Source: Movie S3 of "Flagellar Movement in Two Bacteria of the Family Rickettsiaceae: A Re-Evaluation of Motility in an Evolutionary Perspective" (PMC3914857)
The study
The authors characterise bacteria of the family Rickettsiaceae (order Rickettsiales) that live inside protist ciliates from aquatic habitats. They use live light microscopy, electron and atomic force microscopy, 16S rRNA gene sequencing and FISH, and discuss what the traits of these bacteria may say about the ancestors of the group.

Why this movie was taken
It is part of the live observation of the symbionts in their host. The host is Paramecium multimicronucleatum strain LSA, a monoclonal culture from a canal in Lucca, Italy, naturally carrying the bacteria. No dye or fluorescent marker is mentioned; contrast is from transmitted light (the methods state differential interference contrast for in vivo observations). Single panel showing part of one host cell; the caption says the host macronucleus and the somatic and oral ciliature are in view, but nothing is labelled in the frames. No clock, frame interval or scale bar is given. The file has 558 frames, only about 124 of them distinct, so many are repeats.

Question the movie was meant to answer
Where are the bacteria in the living host cell, and do they show any movement of their own there?

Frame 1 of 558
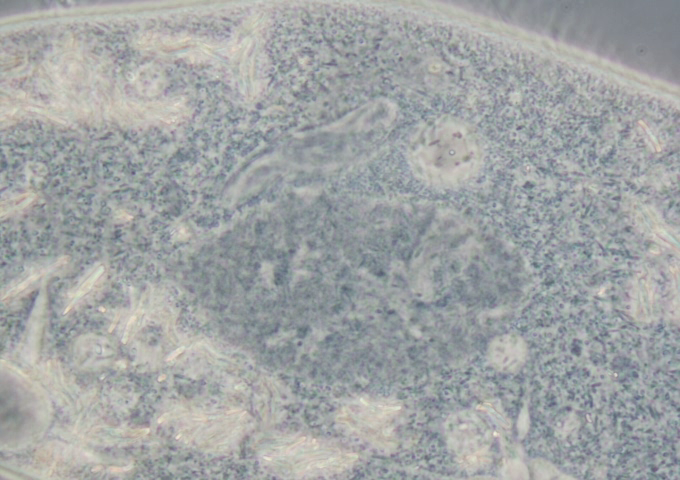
This is a living Paramecium, a single ciliate cell that feeds by sweeping bacteria into food vacuoles, circulates its cytoplasm, and expels water through contractile vacuoles. Its large central body is the macronucleus, the polyploid nucleus that runs everyday gene expression. Dense chromatin fills most of it and leaves several pale gaps of nucleoplasm. The folded, elongated structure beside it is probably the buccal cavity with its oral ciliature. Somatic cilia fringe the cortex, and round vacuoles hold dark particles, probably ingested food. The rounded body with a tapering spike near the cell margin looks like a contractile vacuole with a radial collecting canal, and the refractile needles in bundles are probably crystals.

Small dark bodies lie in two places. Dots and short rods pack the endoplasm up to the macronuclear edge, and many are probably mitochondria. A few dots and short rods also lie in the pale gaps of the macronucleus, where they could be bacteria or bits of chromatin. The gaps deserve the closest watch, because in another Lucca strain of this species, LSA11-2, the Rickettsiaceae symbiont lives only in the macronucleus (PMC7721670).

One frame cannot reveal motility. The test is whether individual bodies travel along their own paths while their surroundings hold still, rather than jiggling by Brownian motion or drifting together with host streaming.

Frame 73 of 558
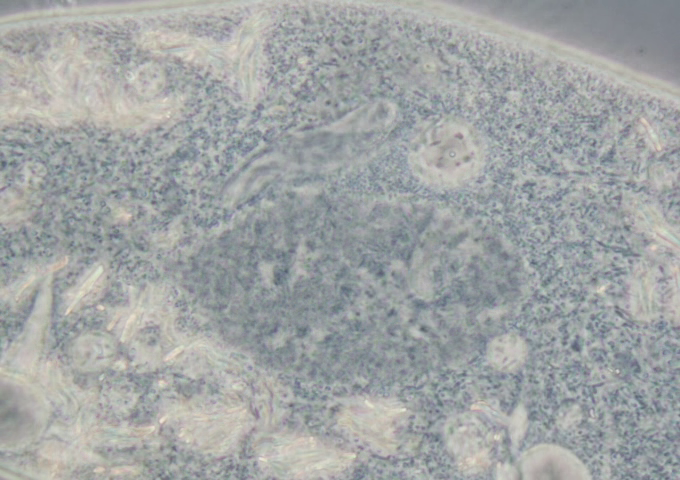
Small bodies are moving inside the macronucleus. In its pale gaps, dark dots and short rods change place from one distinct frame to the next, while the dense chromatin around them stays fixed. The change in the central gap is about four times that in chromatin and nearly twice that in the endoplasm. Between about frames 14 and 47 one body slips across the upper part of the central gap by roughly two of its own widths. Bodies swimming in nucleoplasm fit best. Cytoplasmic particles above or below the nucleus should show over the chromatin too.

The endoplasm behaves differently. Its dots and rods creep slowly with their neighbours, next to the macronucleus mostly away from the swelling contractile vacuole, and a long dark rod beside the crystals at the cell's side is already there at the start. This looks like passive transport of mitochondria and other small bodies. The folded structure flickers strongly inside a fixed outline, as expected of beating oral cilia.

The host's water-expulsion system is working. Below the macronucleus, a contractile vacuole comes into view quickly and then grows more slowly, probably refilling after an earlier discharge. At the other vacuole, the canal widens at its base, so fluid is probably collecting there.

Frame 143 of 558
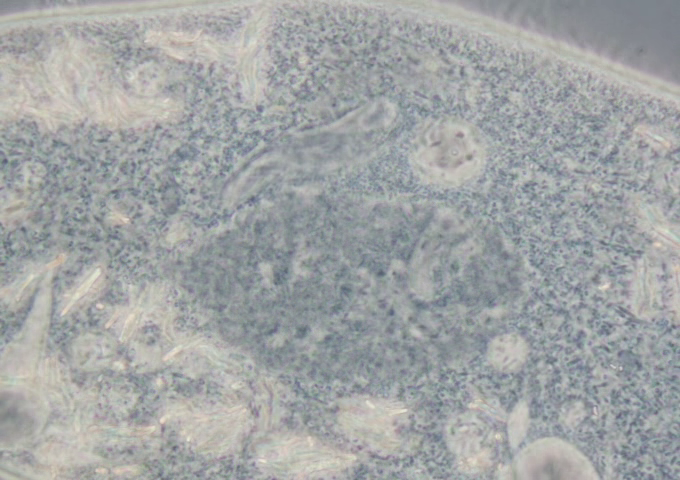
Separate bodies keep travelling through the macronuclear gaps. From about frame 89 to 110 one dark body near the upper edge of the central gap moves in a nearly straight line by about two of its own widths, while others nearby hold still or shift separately. A few turn from dot to short rod, as rods do when they tilt. The chromatin and the darkest fixed spots do not move with them. Independent paths inside a still nucleus are what motile intranuclear bacteria would produce, and a steady run is harder to get from Brownian jiggling.

The endoplasm gives weaker evidence of self-movement. Dots beside the macronucleus still creep together, and the long dark rods near the crystals at the cell's side keep their places, so these bodies look carried or anchored. Most are probably mitochondria.

The host is still collecting water for expulsion. The contractile vacuole below the macronucleus enlarges more slowly than before, and the tapered canal beside it swells into a clearer spindle. No discharge is seen. The cilia along the cortex change position, as expected of a beating coat.

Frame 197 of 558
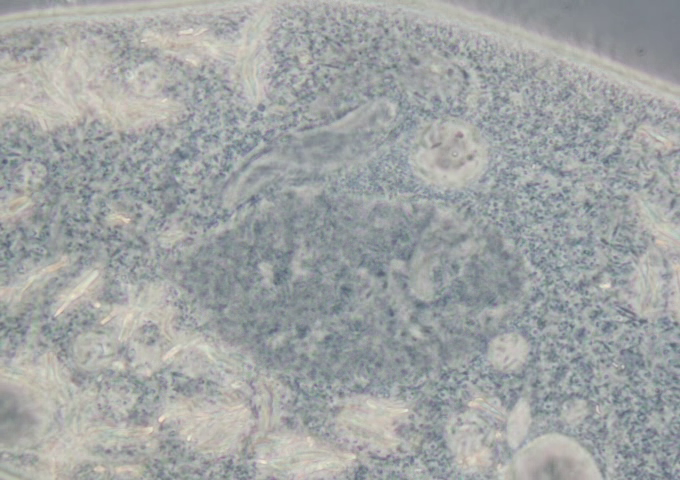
One of the host's collecting canals empties or collapses over this interval. The long tapered canal at the contractile vacuole farther from the food vacuole is still broad past frame 150, narrows to a strand by about 174 and is lost by 190, while its vacuole stays in view and nearby crystals shift only slightly. The canal has probably passed its fluid into the vacuole, as radial canals do in other Paramecium, although a canal sinking out of focus would look similar. The other vacuole enlarges a little more with its spindle-shaped canal still present, so the two complexes seem to be out of step. Neither discharges.

A rounded compartment holding dark particles gradually appears between the food vacuole and the cortex, probably a second vacuole moving into focus. Short dark rods lie along its edge.

Within the macronucleus, bodies in the pale gaps keep changing place at the same pace as before, and the chromatin stays put. Some sit beside a fixed dark spot for several frames before shifting, so movement and pauses alternate. In the endoplasm, dots creep with their neighbours, and a small parallel group of rods toward the cell's side stays near its earlier site, which fits mitochondria or other passive bodies better than swimmers.

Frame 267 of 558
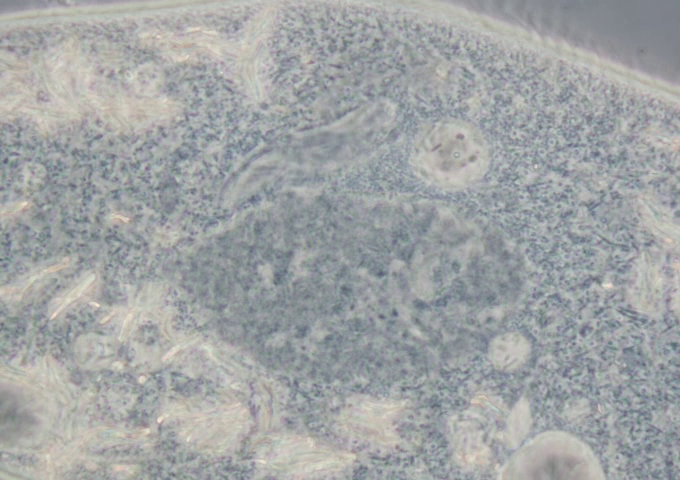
The macronucleus contains two kinds of dark spot, and only one kind moves. A few large dark spots at the edges of the central gap keep their places throughout, so they are probably chromatin or nucleoli. Between them, smaller dots and short rods appear, shift and vanish from one distinct frame to the next, as bacteria swimming through nucleoplasm and in and out of focus would. The dense chromatin beside the gaps shows almost none of this change, so a focus shift of the whole nucleus cannot explain it.

The host's endoplasm moves more slowly and more uniformly. Beside the macronucleus its dots creep with their neighbours toward the cell's side, past a crystal that only tilts. On the opposite side, dots jostle by small steps around a stationary vacuole. Brownian motion and slow flow are enough to explain both.

Depth does matter for some structures: the particle-filled compartment near the cortex fades again, so it has probably left focus.

The contractile vacuole below the macronucleus enlarges slightly and its canal stays swollen, consistent with continued fluid collection without discharge.

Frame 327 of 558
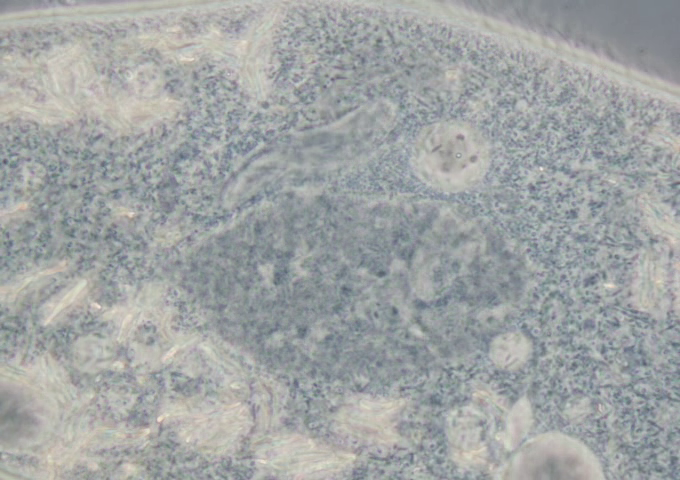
A body in the macronucleus makes one of the clearer runs so far. From about frame 270 to 307 it moves along the upper part of the central gap by roughly two and a half of its own widths, ending against a fixed dark spot. Neighbours lower in the gap move independently, and the chromatin holds still. This fits a bacterium swimming through nucleoplasm and stopping at an obstacle, although its identity cannot be read from unlabelled contrast.

In the endoplasm, the small bodies creep with their neighbours past a small vacuole and a crystal that hardly shift. The parallel group of long rods at the cell's side is still there at the end, near its earlier site. Such persistence argues that these rods are not swimmers, and they are more likely mitochondria or other host bodies.

The wedge between the folded structure, food vacuole and macronucleus remains finely grained and almost motionless. Oral fibres or small vesicles probably fill it and keep larger bodies out.

The contractile vacuole below the macronucleus no longer enlarges measurably and its canal persists, so filling has slowed or paused without discharge.

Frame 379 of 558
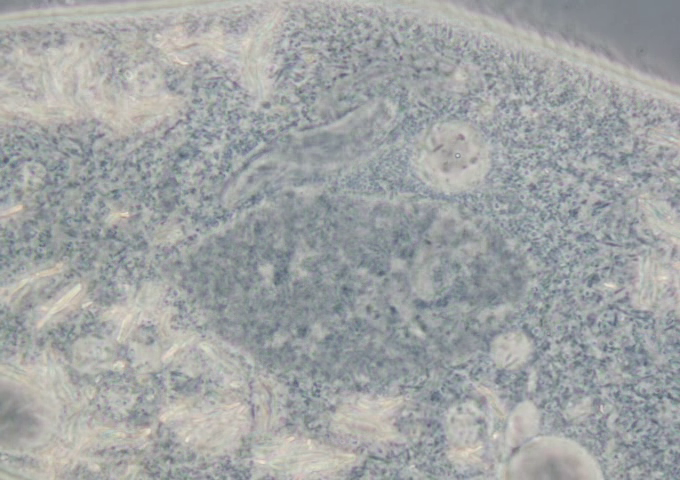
Bodies in the macronucleus alternate between staying and moving. One in the lower part of the central gap keeps nearly the same place from about frame 329 to 374. Higher up, another moves steadily from about 357 to 378 by roughly two of its own widths, then stops. Different behaviour within one still gap is hard to explain by nuclear drift or focus, and suits motile bacteria that pause between short runs.

The food vacuole gives a passive comparison: its dark contents shift only slowly, with about a third of the frame-to-frame change seen in the macronuclear gap. In the endoplasm between the crystal mass and macronucleus, dots give way to longer rods along the crystal margin while the nearby vacuole and needle barely move. Those rods may simply have turned flat into focus.

The host's collecting canal also changes shape. The canal beside the vacuole below the macronucleus goes from a pointed spindle to a shorter, rounded sac, with only a faint strand beyond it. In other Paramecium, the part of the canal next to the vacuole swells into an ampulla that holds fluid before passing it on, and this is probably that ampulla. The vacuole does not measurably enlarge or discharge.

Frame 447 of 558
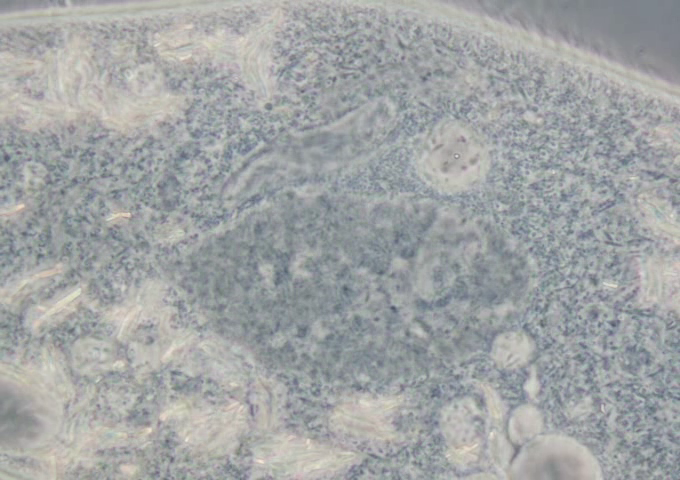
A body in the macronucleus makes the longest run followed so far. From about frame 400 to 430 it crosses the upper part of the central gap by roughly three of its own widths, then holds its new place to the end of the interval. The fixed spot it passes and the chromatin around it do not move. A persistent run that ends in a stop is good evidence for self-propulsion within the nucleus. A short local flow cannot be excluded, but other bodies in the same gap do not travel with it.

The host's collecting system is still loading fluid. The ampulla-like sac against the contractile vacuole rounds into a near-sphere, while the faint strand beyond it swells into a small, separate spindle. Fluid is probably arriving from farther up the canal as a discrete bead. A second curved canal beside it becomes plumper where it meets the vacuole. The vacuole itself barely changes and does not discharge, so fluid appears to be held in the canals.

In the endoplasm, the rods along the crystal margin give way to dots and short rods at mixed angles, while vacuoles and needles stay near their places. A smooth dark oval patch becomes clearer there, possibly a micronucleus.

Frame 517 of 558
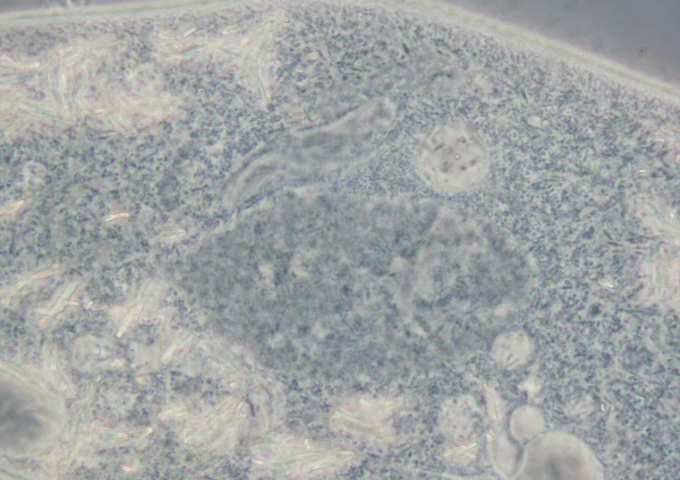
The host's canals stay loaded. The small bead above the ampulla does not drain: it keeps its size or grows slightly and changes from a spindle to a more irregular shape, while the ampulla stays round and full. The second, curved canal broadens at its base, where it meets the contractile vacuole, and reaches its fullest near the end. The vacuole hardly enlarges and does not discharge, so the canals still appear to be holding much of the fluid.

In the macronucleus, the body that stopped after its run stays parked until about frame 489 and then can no longer be followed. Another shifts by about two widths lower in the central gap between about 502 and 515. The gaps as a whole keep changing at the earlier pace and the chromatin remains fixed, so the bodies are still active although single ones pause for long periods.

In the endoplasm between the crystal mass and macronucleus, dots and short rods jostle by small steps around a needle and small vacuole that hold their places. The smooth dark oval patch persists at the same site, which favours a fixed host structure, perhaps one of this species' several micronuclei.

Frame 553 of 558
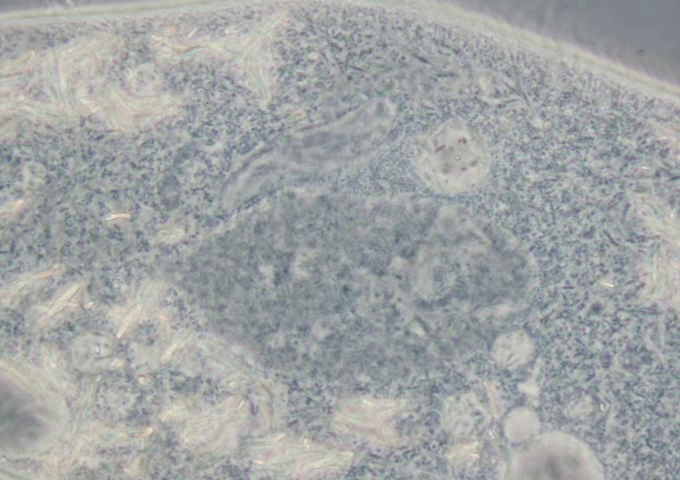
The host's curved collecting canal empties or collapses. Broad at the start, it fades from about frame 518, is largely gone by 535 and does not refill, while the contractile vacuole appears to broaden slightly toward it. Fluid has probably passed from canal to vacuole, although tilting out of focus could contribute. The neighbouring ampulla stays round and full and the bead above it persists, so the canals are out of step, and no discharge is seen.

Small dark bodies still shift within the pale gaps of the macronucleus, several of them sharpening briefly before they move or leave focus. The chromatin around them is almost motionless, so these bodies most likely lie in the nucleoplasm rather than in cytoplasm above or below it. This fits motile symbionts inside the nucleus.

Between the food vacuole and the cortex, longer dark rods are clear at several angles while the food vacuole, macronucleus and smooth oval patch hold their places. The small bodies there have crept along together, so slow host flow, rods turning flat and focus are enough to explain them. They could be mitochondria or trichocysts within the cell.

The movie therefore best supports bacteria in the macronucleus that move on their own, with identity left to a specific probe.

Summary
This Paramecium is a living host whose macronucleus holds small moving bodies. The dense chromatin stays fixed from frame 1 to 553, but in its pale gaps dots and short rods change place between distinct frames throughout. The folded structure, probably the buccal cavity, flickers inside a fixed outline as oral cilia would, and cortical cilia change position. The endoplasm creeps slowly, with neighbouring dots moving together past anchored crystals. The cell also collects water in stages. One contractile vacuole comes into view quickly below the macronucleus, enlarges ever more slowly until about 267, then nearly stops. Its tapered canal swells into a spindle by 143 and rounds into an ampulla-like sac by 379–447. A bead above it forms by 447 and persists, and a curved neighbouring canal is largely lost by 535. At the other vacuole, the long canal is lost by about 190. No discharge is seen. With no frame interval given, speeds cannot be calculated.

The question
The bacteria are most likely inside the macronucleus, in the nucleoplasm between chromatin masses, and they most likely move by themselves. Frame-to-frame change in the central gap is about four times that in the chromatin and about 1.7 times that in the endoplasm beside the nucleus. Cytoplasmic bodies above or below the nucleus should show over chromatin too. Single bodies make short runs of about two to three of their own widths (14–47, 89–110, 270–307, 357–378, 400–430) and also stay parked for long periods. Linked bodies in the gap took large steps about six times as often as endoplasmic ones. This agrees with other work: in strain LSA11-2, also from Lucca, FISH found the flagellated symbiont only in the macronucleus, with high motility in living cells (PMC7721670), and in another strain of this species symbionts moved short distances between chromatin bodies (PMC7183750). The endoplasmic dots and rods are mostly explained by mitochondria, slow flow and jostling, though a few bacteria there cannot be excluded. Identity needs a specific probe, and the fastest movements may be missed at this sampling.

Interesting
First, the moving bodies keep to the chromatin-free gaps and alternate runs with stops. Dense chromatin may act as a barrier, so nuclear architecture could set where the symbionts swim. I am fairly sure of the confinement, less so of the cause; swimmers packed in chromatin might also be invisible. High-speed imaging, with a DNA dye and a bacterial probe after fixation, would test this.

Second, the canals empty out of step, and the ampulla stays swollen while its vacuole hardly grows (379–553). Each canal may control its own fluid transfer, or slight flattening may slow the cycle. I am fairly sure of the shape changes, less so of the cause. Imaging complete cycles in free and compressed cells at different osmolarities would test this.

Third, crystals lie in bundles within pale zones containing few dark rods. Crystals in other Paramecium contain guanine or calcium struvite and may store nitrogen or remove waste (PMC11246328). The clustering is clear, but any link to the symbionts is speculative. Raman spectroscopy, and comparison with uninfected cells on the same diet, would test both.

